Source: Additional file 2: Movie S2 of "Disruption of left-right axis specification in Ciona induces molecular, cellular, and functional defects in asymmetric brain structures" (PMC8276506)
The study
The authors remove the chorion (egg membrane) of Ciona robusta embryos early, a treatment known to disturb left-right asymmetry, and examine larval brain anatomy, gene expression and behaviour.

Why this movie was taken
It compares two classes of early-dechorionated larvae, picked in an earlier light-dimming behavioural screen and then sorted by the side of the ocellus pigment cell: normal (right) or inverted (left). Larvae, about 25 h post-fertilization, are in a petri dish of seawater with 0.2% methyl cellulose, filmed from above under 700-nm light, with no fluorescent marker. A 505-nm LED is dimmed to 0 lux (from 600 or 1500) at 13 s. Left panel: "Normal L/R"; right panel: "Inverted L/R"; two larvae of each type. The right panel looks like two stacked recordings. The movie covers 26 s at real-time speed, 231 frames (about 0.11 s per frame, calculated). No scale is given.

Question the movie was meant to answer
How does each larva move before and after the light dims, and do the two classes behave alike or differently?

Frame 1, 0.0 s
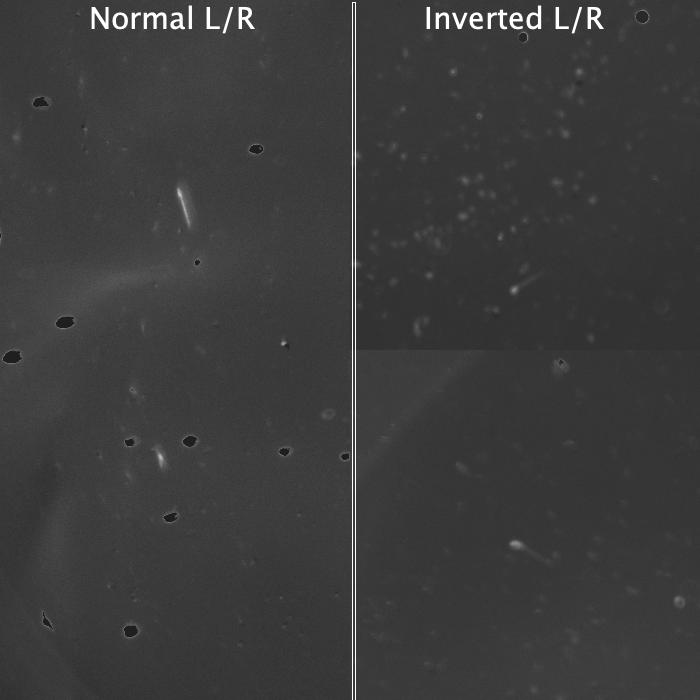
A *Ciona* larva is a trunk carrying a small brain, plus a tail with a notochord flanked by muscle bands that bend it from side to side. In work on normal larvae, ciliary photoreceptors of the ocellus, on the brain's right side, hyperpolarize in light and depolarize when it dims. One group of them, largely GABAergic, signals dimming through inhibitory relay neurons in the posterior brain. Inhibiting those relays is thought to release the motor ganglion from inhibition, so the tail muscles start swimming. The shadow response therefore depends on asymmetrically placed sensory cells connecting with the right partners. Early chorion removal disturbs that placement, so the test is whether larvae with a left-sided ocellus still turn dimming into swimming. The 505-nm light should excite the opsin strongly, whereas the 700-nm filming light should be nearly invisible to the larvae.

At this moment the LED is still on, 13 s before dimming. Both inverted larvae show a compact trunk and a thin, nearly straight tail; one normal larva is also straight, and the other looks short and blurred, probably tilted or out of focus. No clear tail bend is visible, which fits rest, but one frame cannot show whether any larva is swimming.

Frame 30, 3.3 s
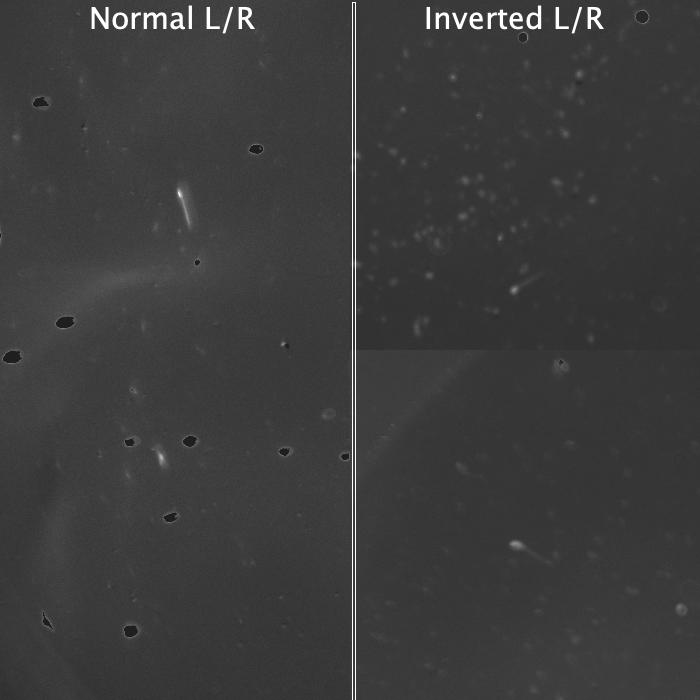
All four larvae are resting under the steady light: over these 3.3 s each trunk keeps its place and heading, and no tail shows a clear bend. This settles what the first frame could not. Sustained swimming would have carried a larva away, although a single brief flick could still be missed. The short, blurred normal larva holds the same posture throughout, so a tilted or out-of-focus body remains more likely than a beating tail.

Quiet tail muscle is what the disinhibition model predicts in constant light, with ocellus photoreceptors hyperpolarized and the posterior-brain relays probably still holding the motor ganglion down. Rest does not prove that, because *Ciona* larvae also pause between spontaneous swimming bouts. The two classes therefore share the same baseline so far. Stillness in the inverted larvae does not reveal whether their left-sided ocellus is connected to the motor pathway; only the dimming can test that.

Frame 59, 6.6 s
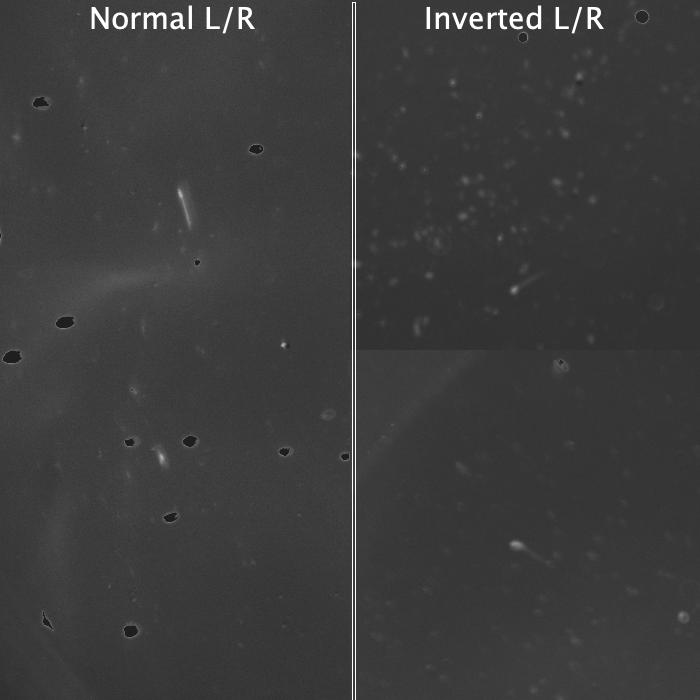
All four larvae are still resting under the steady light. From 3.3 to 6.6 s every trunk keeps its position and heading, and no tail shows a sustained bend, so none of them has started a spontaneous swim. In the lower inverted recording a loose particle drifts slightly while the larva stays put, so that larva is not being carried along. It is probably resting on or near the dish bottom.

The longer quiet period strengthens the shared baseline: neither class is swimming continuously, as might be expected if the motor ganglion had permanently escaped inhibition. The stillness still fits tonic inhibition by the posterior-brain relays, but an ordinary pause between swims, with little drive to the motor neurons, would look the same. With no spontaneous swimming in progress, a bout starting just after 13 s would be easier to attribute to dimming.

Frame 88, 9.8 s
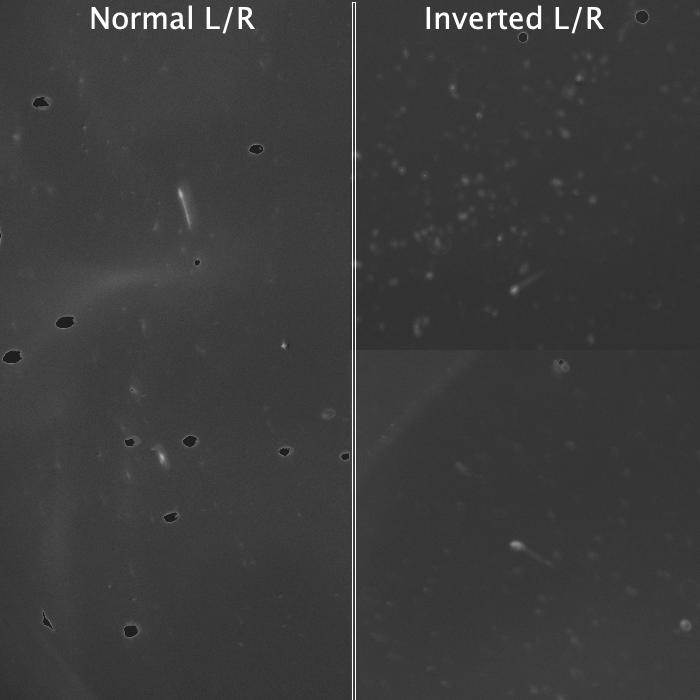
[9.8 s] All four larvae are still at rest with about 3 s of light left: every trunk keeps its place and heading, and no tail bend appears. The short, blurred normal larva also keeps the same outline, so it is not beating its tail steadily.

Nearly 10 s of quiet in both classes suggests that constant light is not driving swimming in either. Photoreceptors held in steady light probably give the relays little new signal, so the motor ganglion stays below the level needed to start a bout, whether through inhibition or lack of excitation. Rest in only two larvae per class cannot separate these explanations, nor show that the inverted larvae can swim at all. If they stay still after dimming, a fault in sensing, wiring or the motor system would remain possible.

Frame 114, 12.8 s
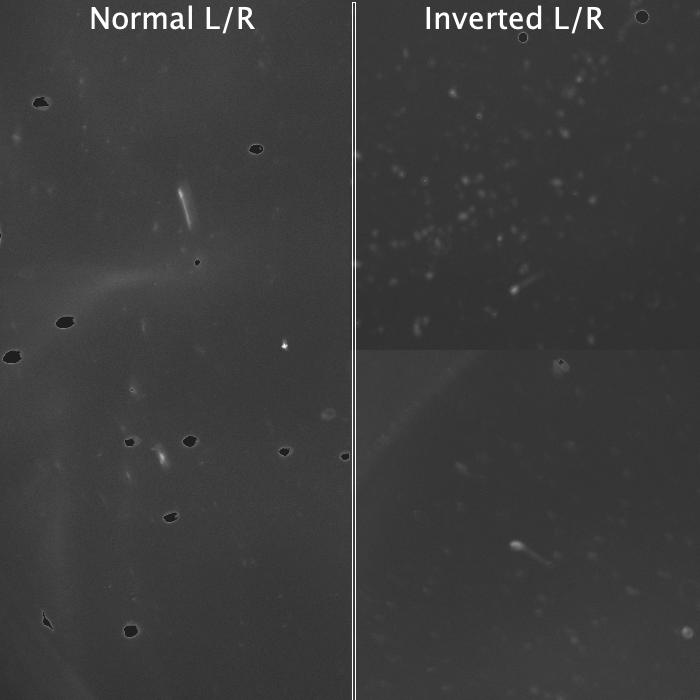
All four larvae are still resting at the last moment before dimming. From 9.8 to 12.8 s each trunk holds its position and heading and each tail its line, including the short, blurred normal larva, so neither class has begun a swim. Even a brief tail flick would probably have left a larva slightly turned or shifted, and none is.

The baseline is now complete: nearly 13 s of light with no visible swimming in either class. The ocellus photoreceptors have probably settled into a steady, light-adapted state, so the coming fall to 0 lux should be a sharp change for any that work, whichever side they lie on. What may differ is the next step, whether their signal reaches the posterior-brain relays. Swimming that starts soon after 13 s would therefore point to dimming as the trigger, although with two larvae per class a coincidental spontaneous bout cannot be fully excluded.

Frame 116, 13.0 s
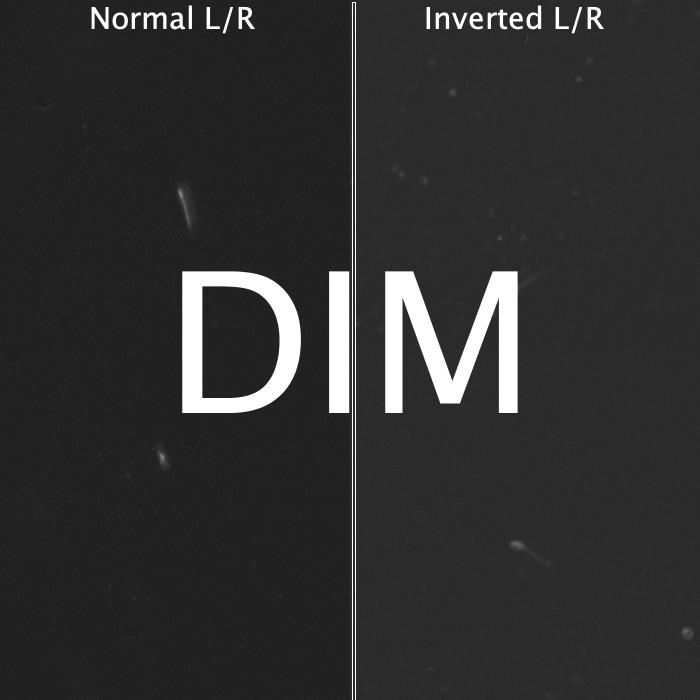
The light has just fallen, and no larva has started to swim yet. The field darkens abruptly between 12.9 and 13.0 s, so the larvae have had at most about 0.1 s of darkness. Both normal larvae and the lower inverted one keep the same position and heading. The upper inverted larva's trunk is hidden by the caption, but its visible tail lies along the same line as before.

In any working ocellus, the loss of 505-nm light should now be letting the photoreceptors depolarize and begin releasing transmitter. From work on normal larvae, that signal must still silence the posterior-brain relays and free the motor ganglion before the tail muscle contracts. Stillness at this point is therefore probably just delay, not a failed response, and says nothing about wiring in either class. The larvae look fainter because less light reaches the camera, not because they changed.

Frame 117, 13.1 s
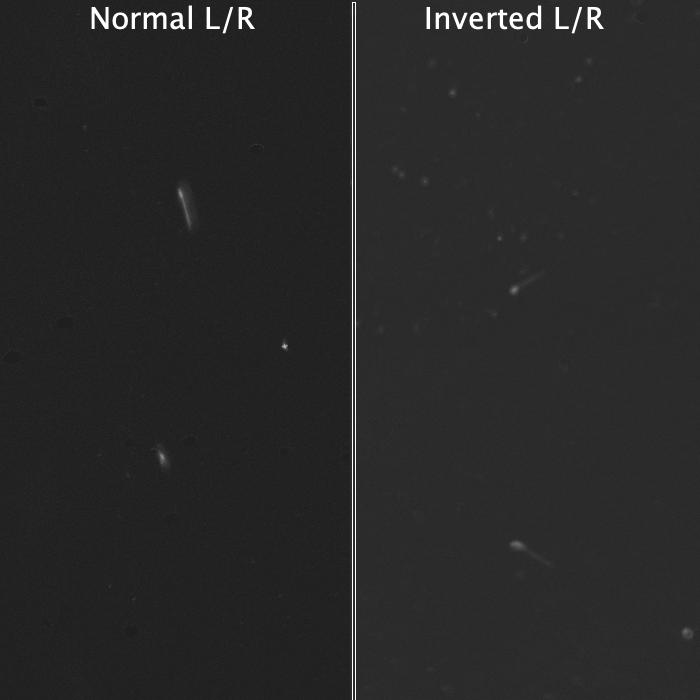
No larva has started swimming by 0.1 to 0.2 s after the light fell. Both normal larvae and the lower inverted one keep the same position and heading. The upper inverted larva, whose trunk is visible again, has a straight tail along the line seen at 13.0 s, so the caption was not hiding the start of a swim.

The response, if it comes, is therefore slower than one or two frames in both classes. That is reasonable for this pathway: the opsin cascade in a ciliary photoreceptor must shut off before the cell depolarizes, and its transmitter must then silence the relays long enough for the motor ganglion to escape inhibition. Phototransduction recovery is probably a slow step, whereas muscle contraction itself should be fast. The shared stillness still cannot distinguish a signal in transit from one that never reaches the motor ganglion.

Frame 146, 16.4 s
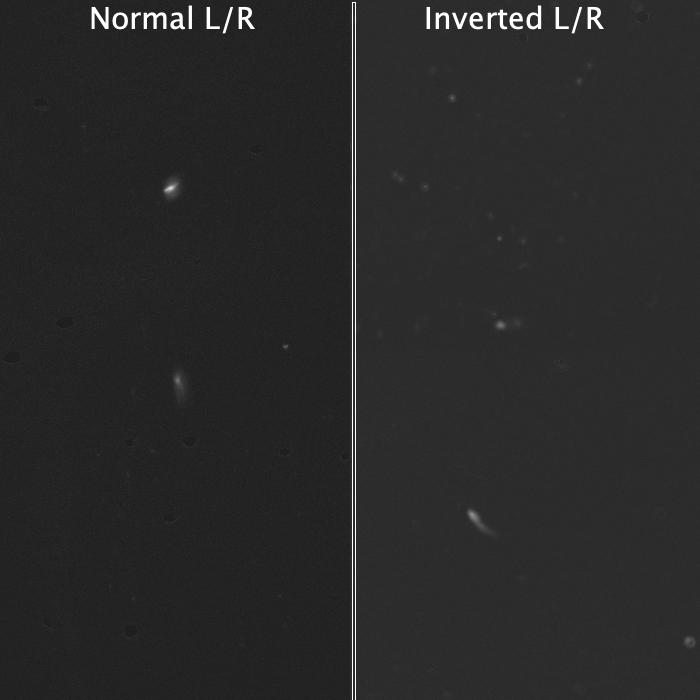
All four larvae have switched from rest to swimming, so dimming activates the tail motor system in both classes. The upper inverted larva's trunk shifts first, about 0.2 s after the light fell; the lower inverted and lower normal larvae move by 0.3 to 0.4 s, and the upper normal one by about 0.5 s. The earlier stillness was therefore delay. The lower normal larva then travels almost at once, whereas both inverted larvae wag for about a second before advancing, the upper one swinging its trunk counterclockwise before its path curves clockwise. The upper normal larva bends its tail deeply to both sides, straightening between bends, and begins to turn counterclockwise with little progress. By 16.4 s it looks short and bright, probably because it has tipped toward the camera's line of sight, so some of its swimming may be vertical.

Near-simultaneous onset after 13 quiet seconds makes coincidental spontaneous bouts unlikely. The left-sided ocellus probably still detects dimming and reaches the motor ganglion, presumably by silencing posterior-brain relays so that motor neurons drive the tail muscles. Swimming alone cannot confirm that route, and these pre-screened larvae may not represent all inverted brains. Tail beats are probably too fast for this frame rate to measure their frequency.

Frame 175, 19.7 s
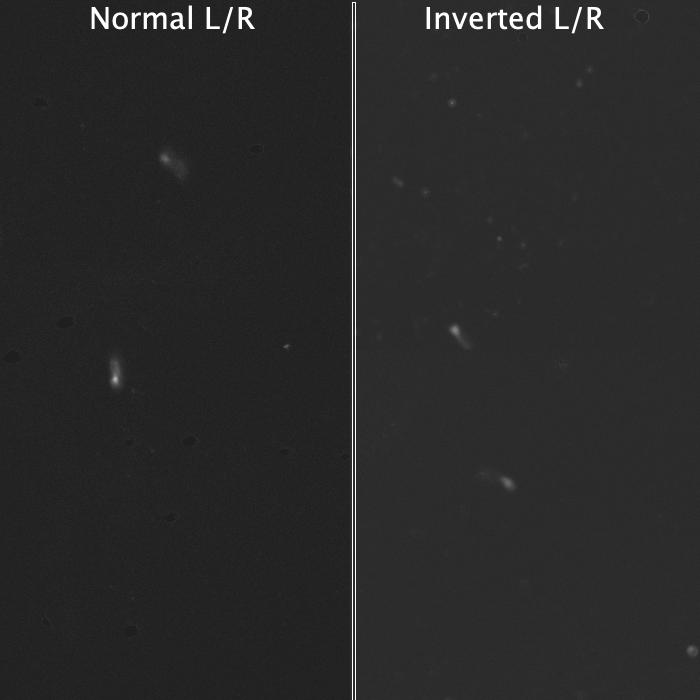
All four larvae are still swimming almost 7 s after dimming, so in both classes the dark drives a sustained bout rather than a single flick. The upper normal larva first pivots: between about 16.7 and 17.9 s its trunk swings counterclockwise through more than half a turn almost on the spot, which fits strongly unequal tail bending. It then moves forward, so its tail muscles now produce thrust as well as rotation. Its companion swims a wide arc that nearly reverses its heading. The lower inverted larva also curves right around, and the upper one advances along a bending path.

Curved, tortuous swimming is typical of the dimming response in other *Ciona* work, in contrast to straighter phototactic swims, and a leftward bias is also reported (PMC6499539). Left and right tail muscle probably still alternate, with an unequal bias that turns the larva. The normal larvae veer counterclockwise, which would be leftward if their dorsal sides face the camera, and the inverted ones mainly clockwise, as a mirrored brain might. With two of each, and without knowing which body side faces up, this remains a guess. Persistence suggests the motor ganglion remains released, though its own rhythm could carry the bout.

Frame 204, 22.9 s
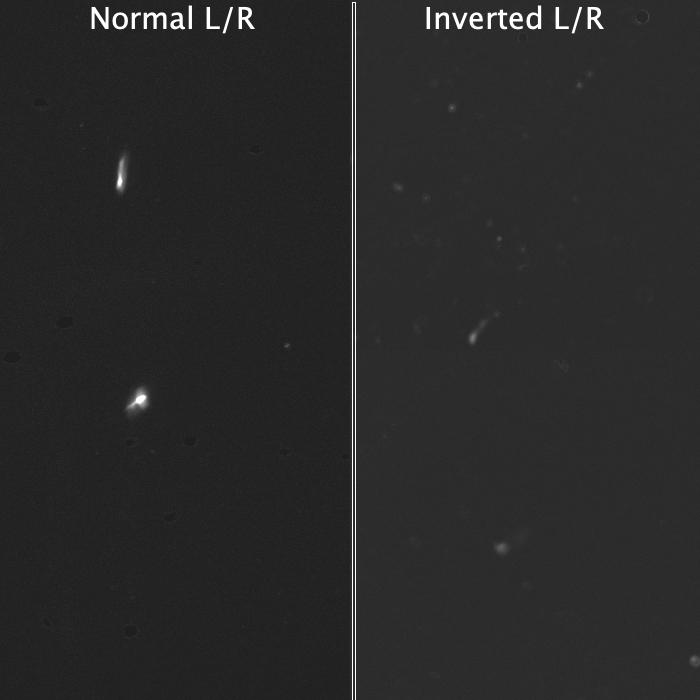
All four larvae are still swimming almost 10 s after dimming, each with a persistent turning bias, so the motor ganglion is sustaining the bout in both classes. The upper inverted larva makes the tightest loop: it swings through roughly two-thirds of a turn and ends close to where it began. The lower inverted larva and both normal larvae trace wider arcs. The rotation noted earlier continues, counterclockwise in the normal larvae and clockwise in the inverted ones, with the same limits on interpreting it.

The tail blur sometimes splits into two lobes or spreads to both sides, most clearly in the normal larvae near the end. This supports left and right muscle bands both contracting within each exposure, with turning probably arising from unequal bending rather than one-sided contraction. The normal larvae sharpen while the lower inverted one blurs, so they probably also swim up or down, and flat paths underestimate their travel. Neither class shows the response ending yet.

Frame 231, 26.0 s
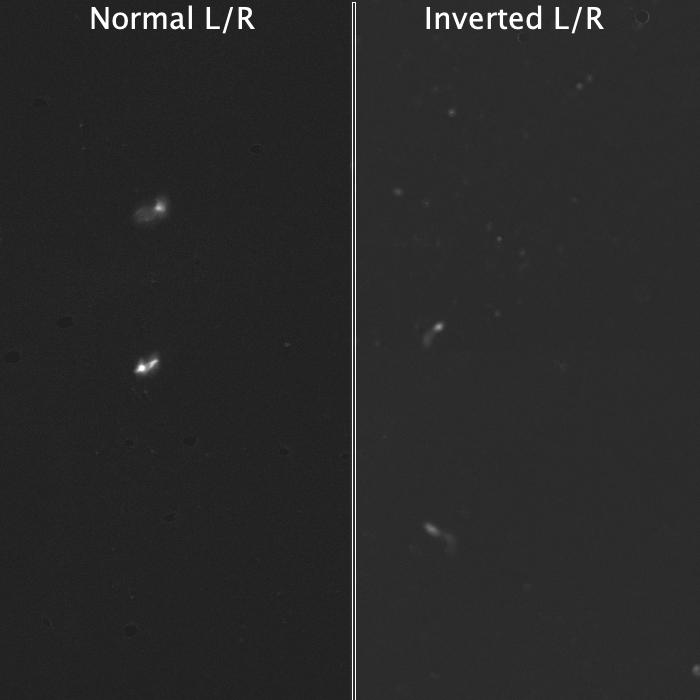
All four larvae are still swimming 13 s after dimming, when the movie ends, so both classes sustain motor output and neither shows the bout stopping. The rotation keeps its sense: both normal larvae turn counterclockwise, from downward through rightward and from obliquely upward right round toward the left, and the upper inverted larva reverses its heading clockwise. The lower inverted larva turns least but advances farthest, sharpening as it probably swims back toward the focal plane. Fan-shaped tail blur in the upper normal larva fits rapid two-sided beating with a steady turning bias.

Both classes thus rest in light, start within a second of dimming and swim along curved paths. Left-sided ocelli can probably still drive this circuit, perhaps because the relay partners are mirrored with them or because photoreceptor axons find their targets from the other side; the movie cannot separate these. Two pre-screened larvae per class cannot show how common a working inverted brain is, or whether turning direction follows brain side.

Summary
In normal *Ciona* larvae, other work indicates that photoreceptors of the ocellus region depolarize when light falls. They are thought to inhibit posterior-brain relays, freeing the motor ganglion to drive left and right tail muscle. Here, two larvae with a right-sided ocellus and two with a left-sided one rested under steady light from 0 to 12.8 s, without a visible flick. The light fell between about 12.9 and 13.0 s, and none had moved by 13.1 s. All four began moving about 0.2 to 0.5 s after dimming, the inverted larvae no later than the normal ones; the delay probably includes phototransduction and relay signalling. One normal larva travelled almost at once and both inverted larvae after about a second. The other normal larva flexed and turned counterclockwise almost on the spot, then advanced from about 17.5 to 18.1 s. All four were swimming along curved paths at 19.7 and 22.9 s, and still at 26.0 s. Tail blur fits two-sided beating with a turning bias. No bout visibly ended, so the motor ganglion sustained its output for most of the 13 s of darkness.

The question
Both classes rest before dimming and swim after it, so in the main response they behave alike. The frames at 0.0, 9.8 and 12.8 s show rest; 13.0 and 13.1 s show the delay; those from 13.2 to 26.0 s show onset and sustained, curved swimming. The movie answers clearly for these four larvae, but only partly for the classes. Two pre-screened larvae each cannot show how often inverted larvae respond; in the study's companion side-view movie, untreated larvae swim off after dimming, while of two clearly visible early-dechorionated larvae one flexes with little travel and the other only drifts. Latency differences below about 0.1 s, and differences in tail-beat rate, would be missed. Turning sense did differ, but its cause is unknown. There is no undimmed control, and behaviour alone cannot reveal how the left-sided ocellus is wired. Sorting by pigment cell adds a further limit, because the photoreceptor group thought to drive the dimming response lies beside the ocellus without its own pigment cell (PMC8419522).

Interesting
1. Both normal larvae turned counterclockwise and both inverted ones mainly clockwise, though one inverted larva first swung its trunk the other way. Dimming swims of normal larvae are reported to be biased leftward (PMC6499539), so a mirrored brain might bias turns rightward. Confidence is low: two larvae per class could match by chance, and a larva seen from its other side reverses its apparent turn. Many larvae could be filmed from two angles, scoring turns relative to dorsal and to ocellus side.

2. One normal larva took about 4 s to move forward, while flexing and pivoting through about a full turn. Strongly unequal left-right bending could do this; its short, bright outline midway suggests it also tipped and perhaps swam vertically, and brief sticking to the dish is possible. The delay is clear, its cause uncertain. High-speed filming from two angles, with tail-muscle calcium imaging, could separate these.

3. Swimming outlasted the single dimming step by more than 12 s. Photoreceptors may keep signalling in darkness, or the motor rhythm may sustain itself. In other work larvae stop about 30 s after a tenfold dim although the light stays low (PMC8419522), so this movie probably ends before the circuit adapts. Persistence is certain, its source is not. Restoring light at different delays, while imaging relay activity, would test this.

